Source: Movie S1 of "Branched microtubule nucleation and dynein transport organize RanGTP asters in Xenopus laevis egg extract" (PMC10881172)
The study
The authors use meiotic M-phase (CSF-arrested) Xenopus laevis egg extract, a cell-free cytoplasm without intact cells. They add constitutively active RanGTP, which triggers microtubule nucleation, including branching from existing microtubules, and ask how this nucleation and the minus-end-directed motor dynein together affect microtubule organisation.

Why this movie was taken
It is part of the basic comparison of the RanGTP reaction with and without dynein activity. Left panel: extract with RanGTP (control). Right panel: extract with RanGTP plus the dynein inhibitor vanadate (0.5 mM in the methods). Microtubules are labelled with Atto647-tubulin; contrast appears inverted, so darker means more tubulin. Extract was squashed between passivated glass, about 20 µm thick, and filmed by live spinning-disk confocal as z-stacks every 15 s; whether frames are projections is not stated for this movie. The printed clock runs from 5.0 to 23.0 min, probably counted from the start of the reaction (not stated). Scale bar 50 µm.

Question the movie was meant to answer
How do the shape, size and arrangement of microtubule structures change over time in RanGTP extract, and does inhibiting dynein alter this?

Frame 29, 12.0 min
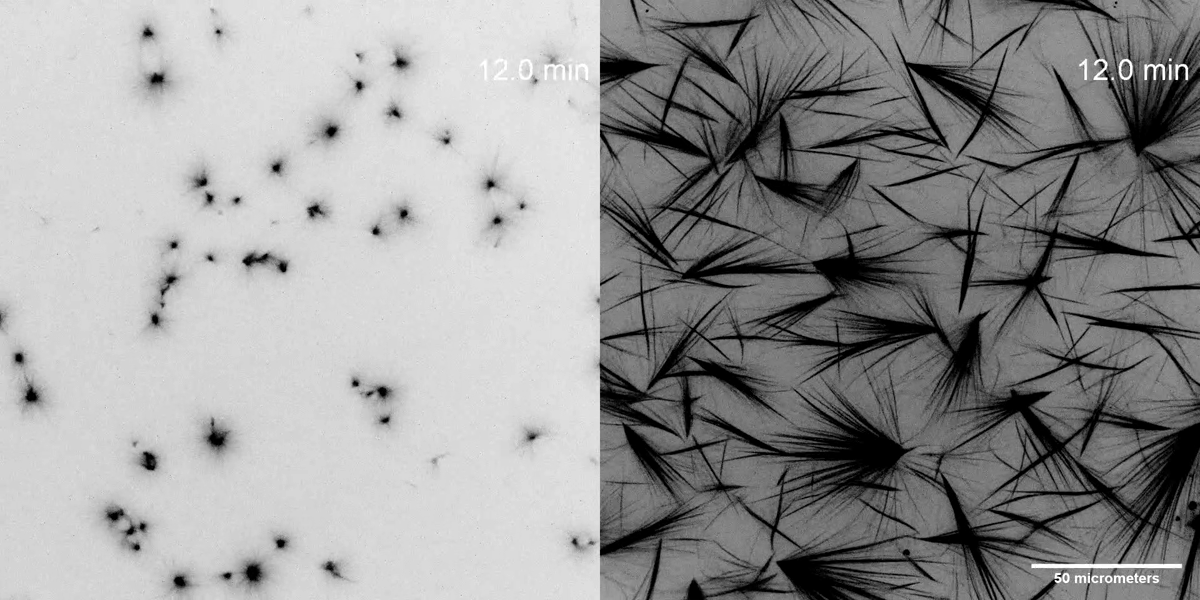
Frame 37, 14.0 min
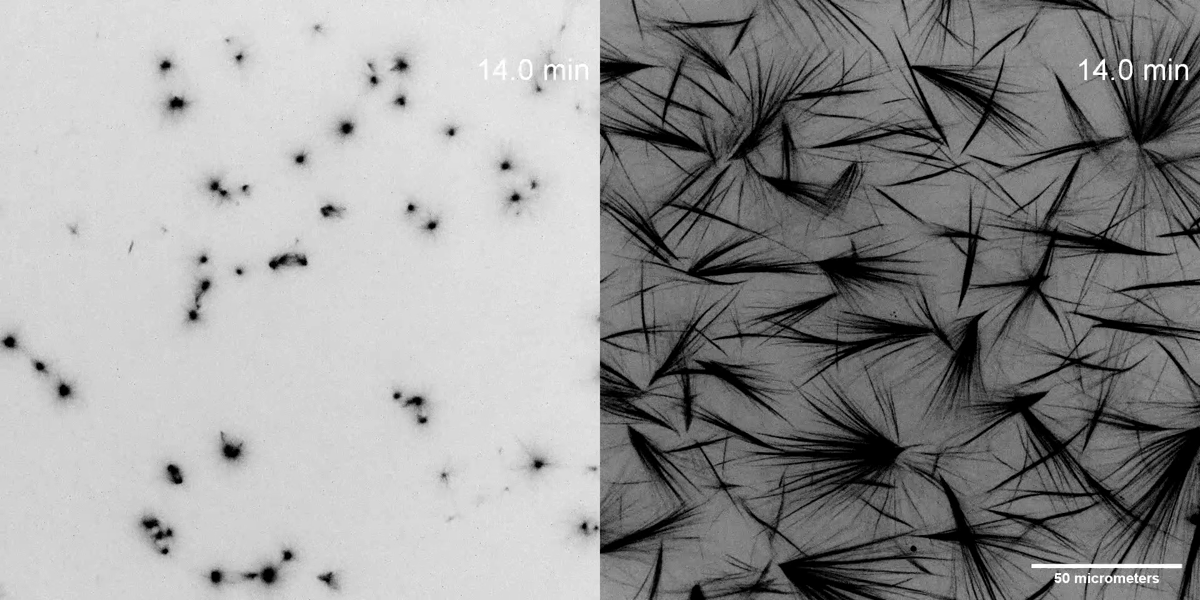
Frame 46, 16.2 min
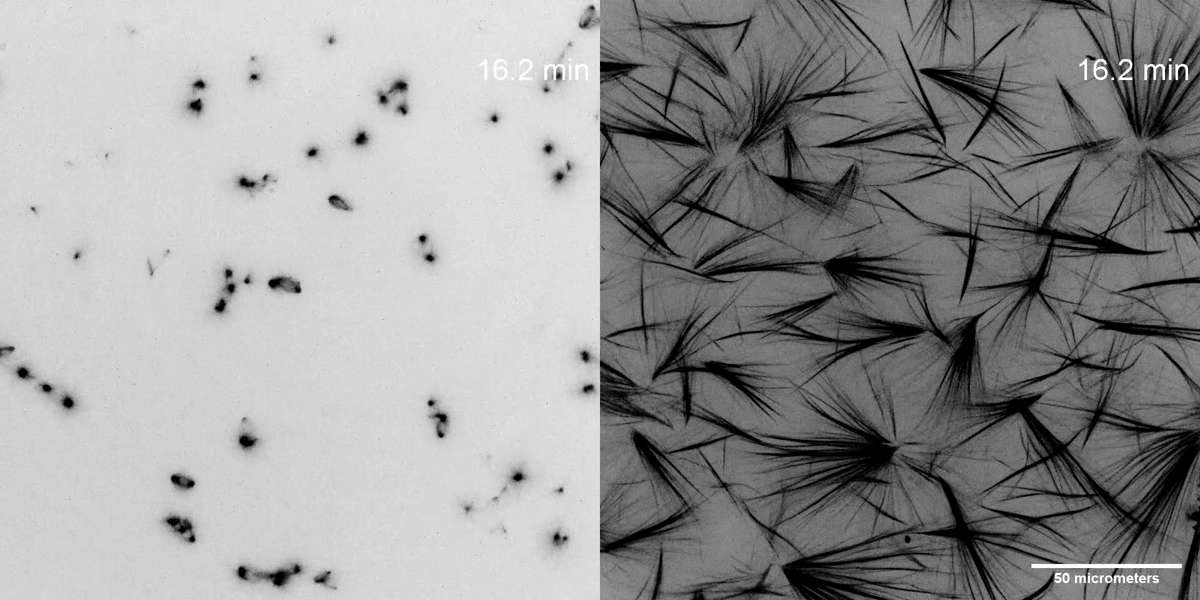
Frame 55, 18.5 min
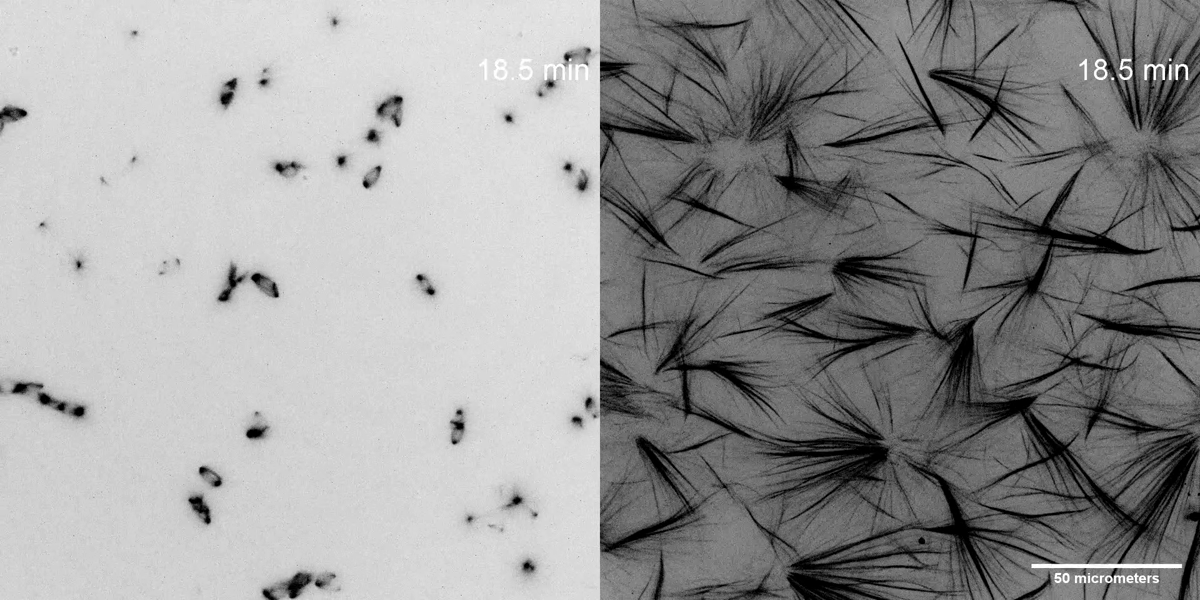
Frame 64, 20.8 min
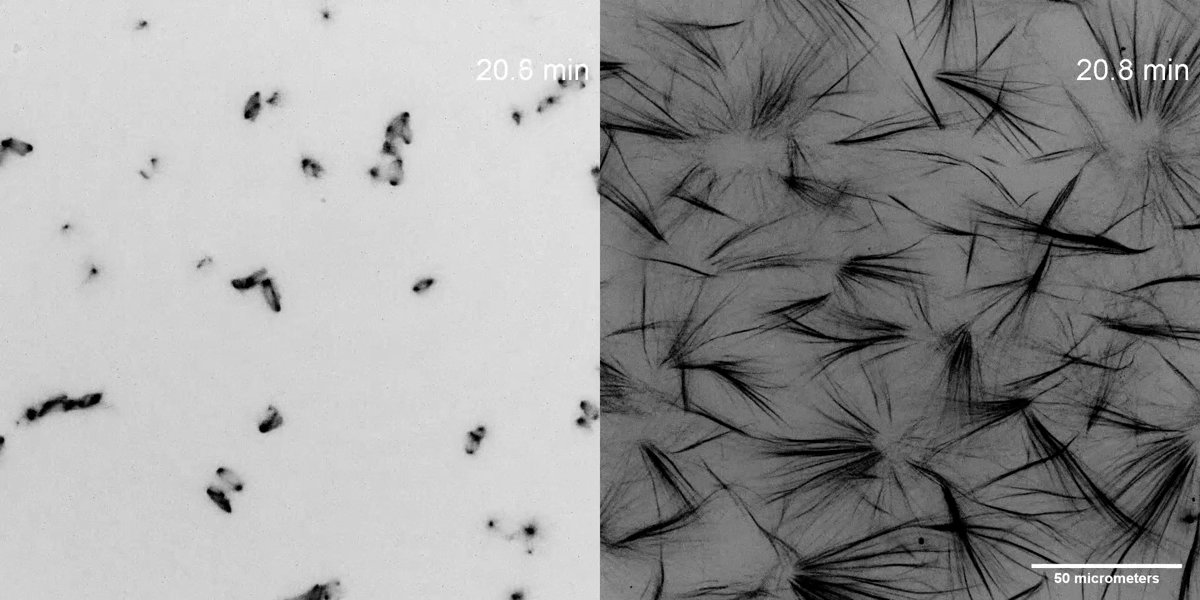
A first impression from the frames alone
Large unfocused fans hollow out at the presumed minus-end apex and end as ray wreaths around pale centres. The apex starts as the densest part of each large fan. A pale slit appears at the upper-left apex near 12 min, widens from 14 min, then appears in the upper-right fan and later in the lower fan. Outer margins do not advance, and some recede. Simple ageing of a plus-end-out fan should erode the outer tips first. Loss that starts at the apex suggests minus-end depolymerisation, loss of minus-end caps, or severing where dynein no longer holds minus ends. Outward sliding by kinesin-5 or release of short apical microtubules could contribute. Polarity is inferred here.

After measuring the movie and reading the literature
Vanadate-treated microtubule fans empty from the apex outward
In one movie of vanadate-treated frog-egg extract, fan-shaped microtubule arrays lose their apex first, and the inner edge then creeps outward at about 1-2 micrometres per minute while the rays hardly move; why this happens was not tested.

The cause is not tested here, and the few checks on a general dynein effect go against it. Fixed 25-min feathers made with vanadate, p50, p150-CC1 or anti-NuMA show no obvious hollow (Fig. 1B, S7A), and a p150-CC1 feather shows no recession in its two-minute clip. All claims below are limited to one vanadate-treated field.

In frog-egg extract, RanGTP makes microtubules branch from one another, and with vanadate the networks become fans. The reader saw large fans hollow out at the apex. That is real. In 11 of 11 lines drawn on different feathers the inner edge moves outward between 14 and 23 min, 10 of them at 0.8-1.8 um/min. Around the fixed original apices of the three named fans, two are nearly empty at 23 min (apex/ring 0.10 and 0.19), the third only partly (0.67). None of 38 control asters followed to 18.5 min hollowed.

The rays hardly move. In 10 of 10 measurable lines texture shifts outward by no more than 26% of the edge movement, and flow around the holes is slightly inward. Sliding is therefore not the main cause, although two lines do shift by over 2 um.

The reader's central argument fails. A simple branching model with static minus ends also empties its apex, since nothing replaces the founder microtubules. With minus-biased branching, as measured in such networks, it recedes more slowly than observed, and faster versions have broad edges. But only 3 of 7 observed edges stay narrow, and two of 11 feathers begin receding early, so turnover is a serious rival. The authors' simulation does not hollow within 450 s.

Minus-end depolymerisation is my leading inference, about 42%. Its speed resembles KIF2A in vitro, and NuMA can halt that loss; a matching speed is not proof. Light damage or a vanadate side effect remains possible. Early clipping hides the exact onset.

The paper plots low tubulin at vertices at 15 min (Fig. 1D,E), but calls feathers growing and static. What appears unreported is the progressive inner front; searches found no match. The decisive experiment is speckles plus a minus-end marker through 12-23 min in p150-CC1 feathers, with kinesin-13 inhibition and an unilluminated field.

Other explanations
1. Ordinary turnover with static minus ends, about 33%. SEEN in a 1-D model only: it empties the apex without minus-end loss or sliding, because branches start outward of their parent, so the reader's premise that ageing must erode tips first fails. FOR: total signal falls in both panels (to 0.64 control, 0.36 vanadate of maximum); A and C recede early, as the model does; 4 of 7 edge widths fall within the model's range. AGAINST: with 1-2 um branching bias the model recedes at 0.1-0.7 um/min; 1.5 um/min needed a 4 um bias and a 10 um edge. The authors' own simulation keeps its apex to 450 s. A fitted 2-D model was not run.
2. Light damage, squash or another vanadate effect, about 14%. FOR: no obvious hollow in bulk-fixed samples. AGAINST: 0 of 38 equally imaged control asters hollowed. An unilluminated field is needed and missing.
3. Outward sliding, about 4%. AGAINST: shift at most 26% of edge movement in 10 of 10 lines, flow slightly inward. FOR: LC and H do shift outward by 2.2-2.3 um, a partial contribution. UR was not measurable. The paper's near-static NEDD1 (2.1 nm/s) is from earlier feathers.
4. Apex left the imaged volume, or something else, about 7%. Z data are missing; sharp inner ray ends argue against it. Clipping hides onset but not a 6-22 um edge movement.

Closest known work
Nearest: PMC10881172 (source, opened): low vertex density at 15 min (Fig. 1D,E). What is left as new is only the progressive outward-moving inner edge after about 14 min, with nearly static rays.
PMC6519983 (Thawani 2019, passages read): same RanQ69L + 0.5 mM vanadate networks, branching biased to minus ends; no late apex loss in the passages.
PMC5207775 (Ishihara 2016, passages read): autocatalytic nucleation with static minus ends and travelling waves; its centrosome re-nucleates.
PMC10284841 (Kraus 2023, passages read): vanadate networks plateau at about 10 min; vanadate nonspecific.
PMC10450741 (Henkin 2023, passages read): KIF2A minus-end loss at 10-30 nm/s, purified proteins.
PMC11812572 (NuMA 2025, passages read): NuMA stops KIF2A loss after gamma-TuRC release.
PMC5814149: abstract only.

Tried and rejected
Bulk outward flow; sliding as the main cause; uniform bleaching or clipping as sole cause; the premise that ageing must erode tips first. My own corrections: edge finders in checks failed on several lines and were replaced by; the a check aster count was circular and replaced by followed asters; hole centres moved by hand flattered LC. A sharp front and a late common onset were first claimed generally; counts (3 of 7, 9 of 11) do not support that. Literature searches on hollow or apex-first loss found no match, but coverage is limited to open papers.

